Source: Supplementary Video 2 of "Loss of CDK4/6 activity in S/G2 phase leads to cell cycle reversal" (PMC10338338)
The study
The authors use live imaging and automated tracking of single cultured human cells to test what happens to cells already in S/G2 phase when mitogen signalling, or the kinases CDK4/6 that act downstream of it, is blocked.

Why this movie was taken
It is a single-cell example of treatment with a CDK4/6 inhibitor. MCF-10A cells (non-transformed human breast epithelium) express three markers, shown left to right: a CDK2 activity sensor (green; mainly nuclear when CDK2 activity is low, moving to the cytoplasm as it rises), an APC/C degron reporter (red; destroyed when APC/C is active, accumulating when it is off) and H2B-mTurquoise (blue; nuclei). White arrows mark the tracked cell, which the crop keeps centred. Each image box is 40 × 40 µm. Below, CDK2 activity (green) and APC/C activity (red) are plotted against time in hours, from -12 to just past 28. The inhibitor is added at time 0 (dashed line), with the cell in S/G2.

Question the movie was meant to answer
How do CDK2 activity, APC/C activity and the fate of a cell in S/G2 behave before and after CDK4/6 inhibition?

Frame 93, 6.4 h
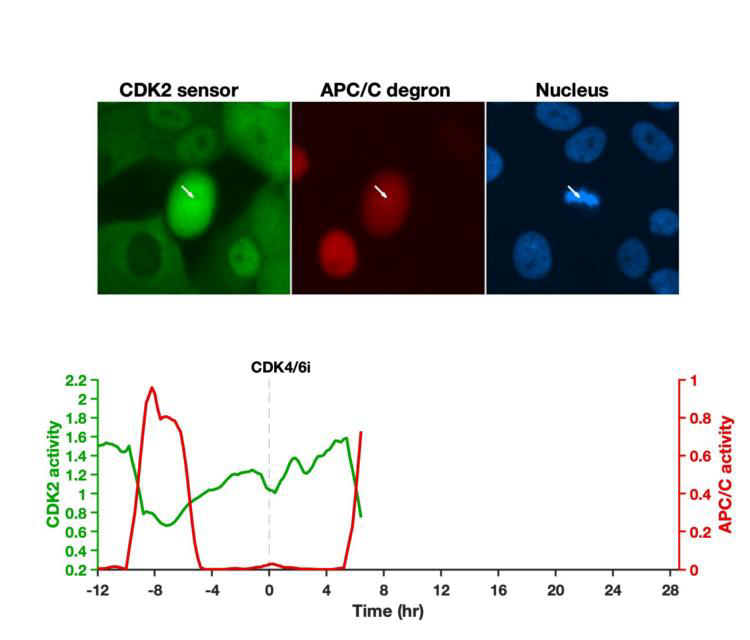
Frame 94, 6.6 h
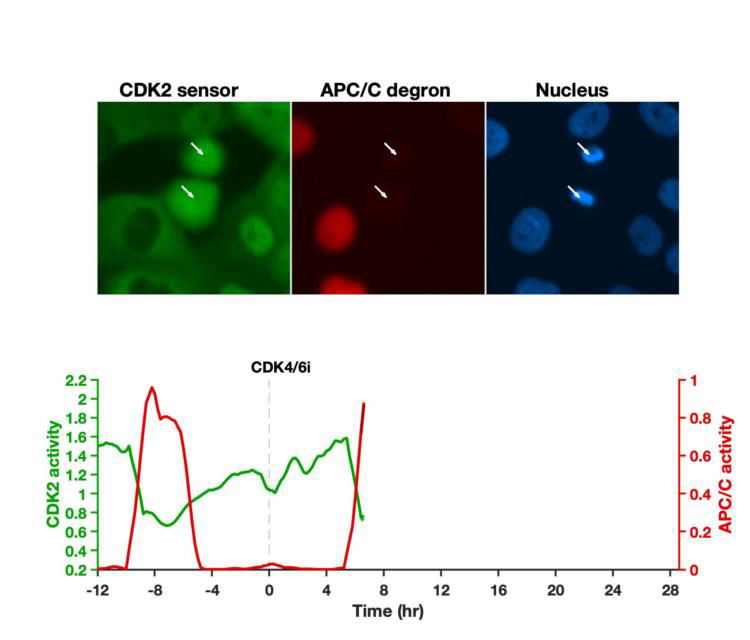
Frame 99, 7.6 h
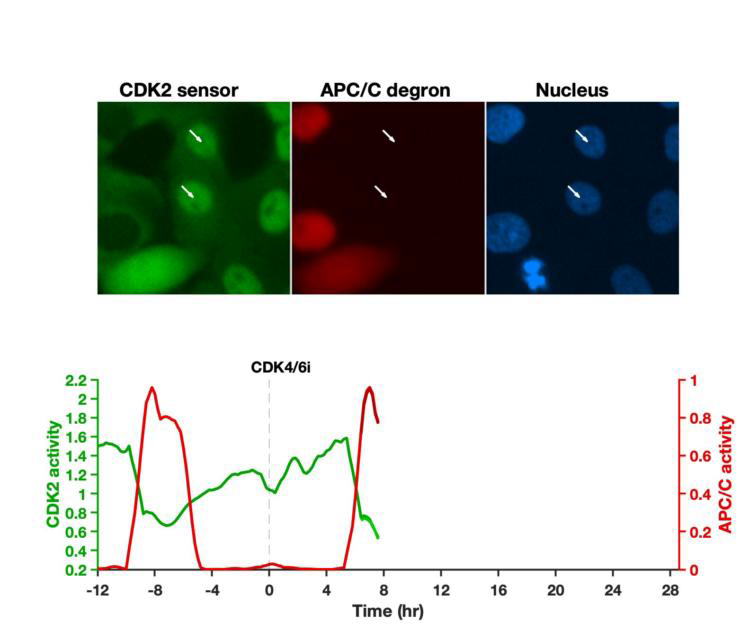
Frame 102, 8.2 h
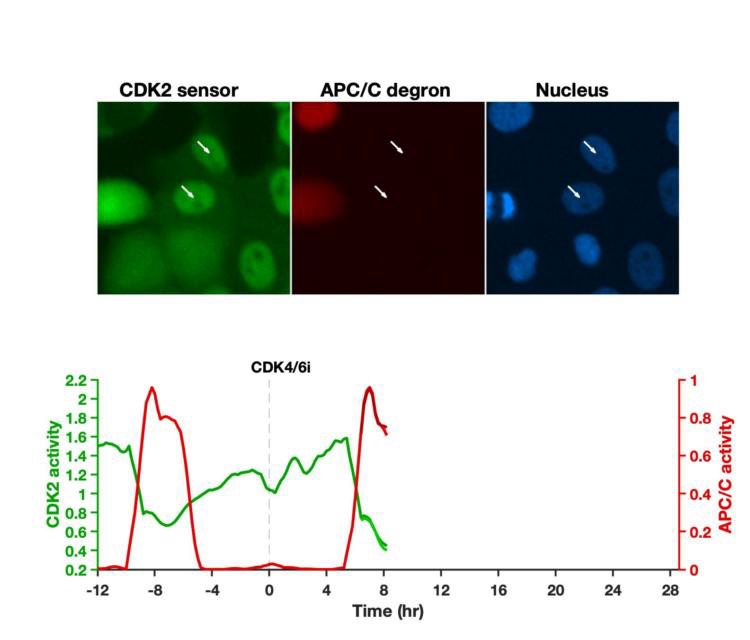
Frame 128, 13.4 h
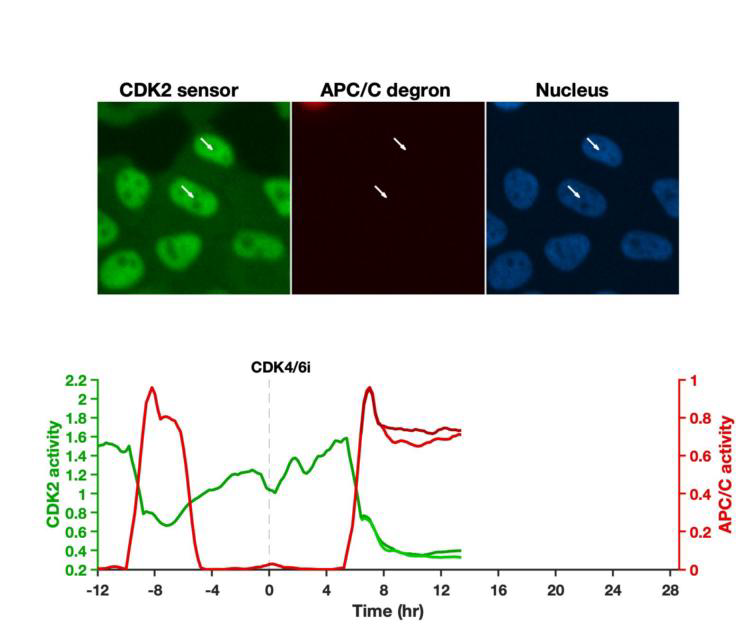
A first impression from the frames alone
A neighbour apparently reaches mitosis after about 14 h without CDK4/6. In the frames, a degron-positive nucleus shows at the edge at about 8.8 h and 13.4 h. As noted, its chromatin compacts at 14.0-14.2 h, its degron spreads, and by 14.6 h the degron is gone and separate nuclei appear. The tracked cell took only 10.5-11.5 h from APC/C shut-off to mitosis. So this neighbour either had just switched APC/C off at drug addition, took an unusually long S/G2, or switched APC/C off after the drug. Each reading strains a simple race in which cells far from mitosis fall back. The companion cell, treated about 1 h after APC/C shut-off, lost its degron without dividing at a similar time. Inference: time to mitosis alone may not decide fate, and CDK2 level or E2F product reserve at drug addition could matter. The cell is cut by the crop, so continuous identity is not certain.

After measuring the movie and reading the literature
Untracked neighbour divides 14 hours after drug
One neighbouring cell really did divide about 14 hours after CDK4/6 was blocked, but its S-phase start was never in view and such late divisions are already plotted in the paper, where most cells treated at the very start of S phase still divide.

What could not be tested comes first. The neighbour is outside the crop until 4.4 h after drug addition, so neither its S-phase start nor its CDK2 level at 0 h is known. One cell and one division are at issue.

The division is real. A degron-positive nucleus is in view from 4.4 to 9.2 h, leaves across the top edge, and reappears at about 12 h within some 6 pixels of where it left. No other degron-positive nucleus is then in the crop, so it is very likely the same cell. At 14.0-14.2 h its chromatin condenses and the degron spreads; by 14.6 h the degron is gone, and from 15 h two nuclei lie side by side. Their CDK2 sensor then turns nuclear, so this was not death or cell cycle exit.

Its stage at drug addition is only inferred. Its degron at about 8 h matches the tracked cell's some 8 h after APC/C shut-off, suggesting S entry near -1 to 0 h. Against this, the degron is flat from 7.4 to 8.6 h. Its CDK2 ratio is high at 6.8-7.8 h by the brighter part of the ring, but medians scatter and fall near the edge, where the ring is cut.

The contrast with the Video 3 cell is fair. That cell shut off APC/C about an hour before the drug and lost its degron by about 14 h without dividing. Beside it, one neighbour measured with less degron at 0.6 h divided at 10.6-11.2 h; another of uncertain onset divided at 12.4-12.6 h. None there divided as late as 14 h.

This does not strain the paper's race. The model sets two variable clocks against each other and does not require early cells to fall back: only about 27-30% treated within an hour of S entry exit. The mitosis clock under the drug has a median of 12.4 h and a tail to nearly 20 h; the exit clock, with mitosis blocked, a median of 15.4 h. Extended Data Fig. 3 plots such mitoses interleaved with exits. The proposed second determinant is there too: cyclin A2 level when signalling is lost, with its half-life setting the exit clock.

So the event is true but ordinary and already in the source paper at population scale. Comparing fate with each cell's CDK2 at drug addition would need the uncropped data.

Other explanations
1. APC/C shut off after the drug: about 23%. For: in Video 3 an upper neighbour had less degron than the tracked cell at 0.6 h (30 against 40) and at 1.4 h was 36, yet divided at 10.6-11.2 h (the raw frames agree). Against: this neighbour's degron was already high at 6.6 h. Not decidable.
2. Onset more than 2 h before the drug, S/G2 over 16 h: about 15%. For: the flat degron at 7.4-8.6 h would suit an older cell with weak reporter. Against: rare in Fig. 2f.
3. Two different cells across the 9.4-11.6 h gap: about 7%. For: out of view. Against: reappears within about 6 px, edge glow at intervals in the gap, no second degron-positive nucleus. The 14 h division stands anyway.
4. Death or cell cycle exit: under 2%; two daughters are seen.
5. Reserve of CDK2 or E2F products decides fate (a mechanism compatible with any onset, so not added to the shares above): untested by this cell; the paper already names cyclin A2 level and half-life.

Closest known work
PMC10338338 (source, opened): same cells, sensors, drug and question. Late divisions after treatment near S entry are plotted and cyclin A2 level is named as a second determinant. What is left as new: only the identity of one untracked cell.
PMC1481568 (opened in passages): mitogen-starved, pocket-protein-deficient fibroblasts arrest in G2 and re-enter after 3-6 h of serum. Shares a mitogen need after the restriction point; no single-cell timing after CDK4/6 inhibition.
PMC9546874 (not opened, search abstract only): CDK4/6 inhibition reverses cell-cycle entry until CDK2 is high; concerns entry.
PMC7576148 (not opened, search abstract only): cells with acutely inhibited CDK4/6 can enter the cycle; bears on rival 1.

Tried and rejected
- Backtracking the neighbour to 0 h: outside the crop before 4.4 h.
- Dating APC/C shut-off from degron level: weak. Expression varies, the display level steps up at drug addition (tracked cell 70 to 93 from -0.2 to 0 h), and the neighbour's degron plateaus.
- Median-ring CDK2 ratio at the edge: confounded by crop and dark gaps; the brighter-quarter measure was added, and both are reported.
- Edge-row intensity as sole proof of mitosis: replaced by the two daughters.
- Video 3 right neighbour before about 2 h, and upper neighbour before about -0.2 h: tracks touch the crop edge, so not relied on.

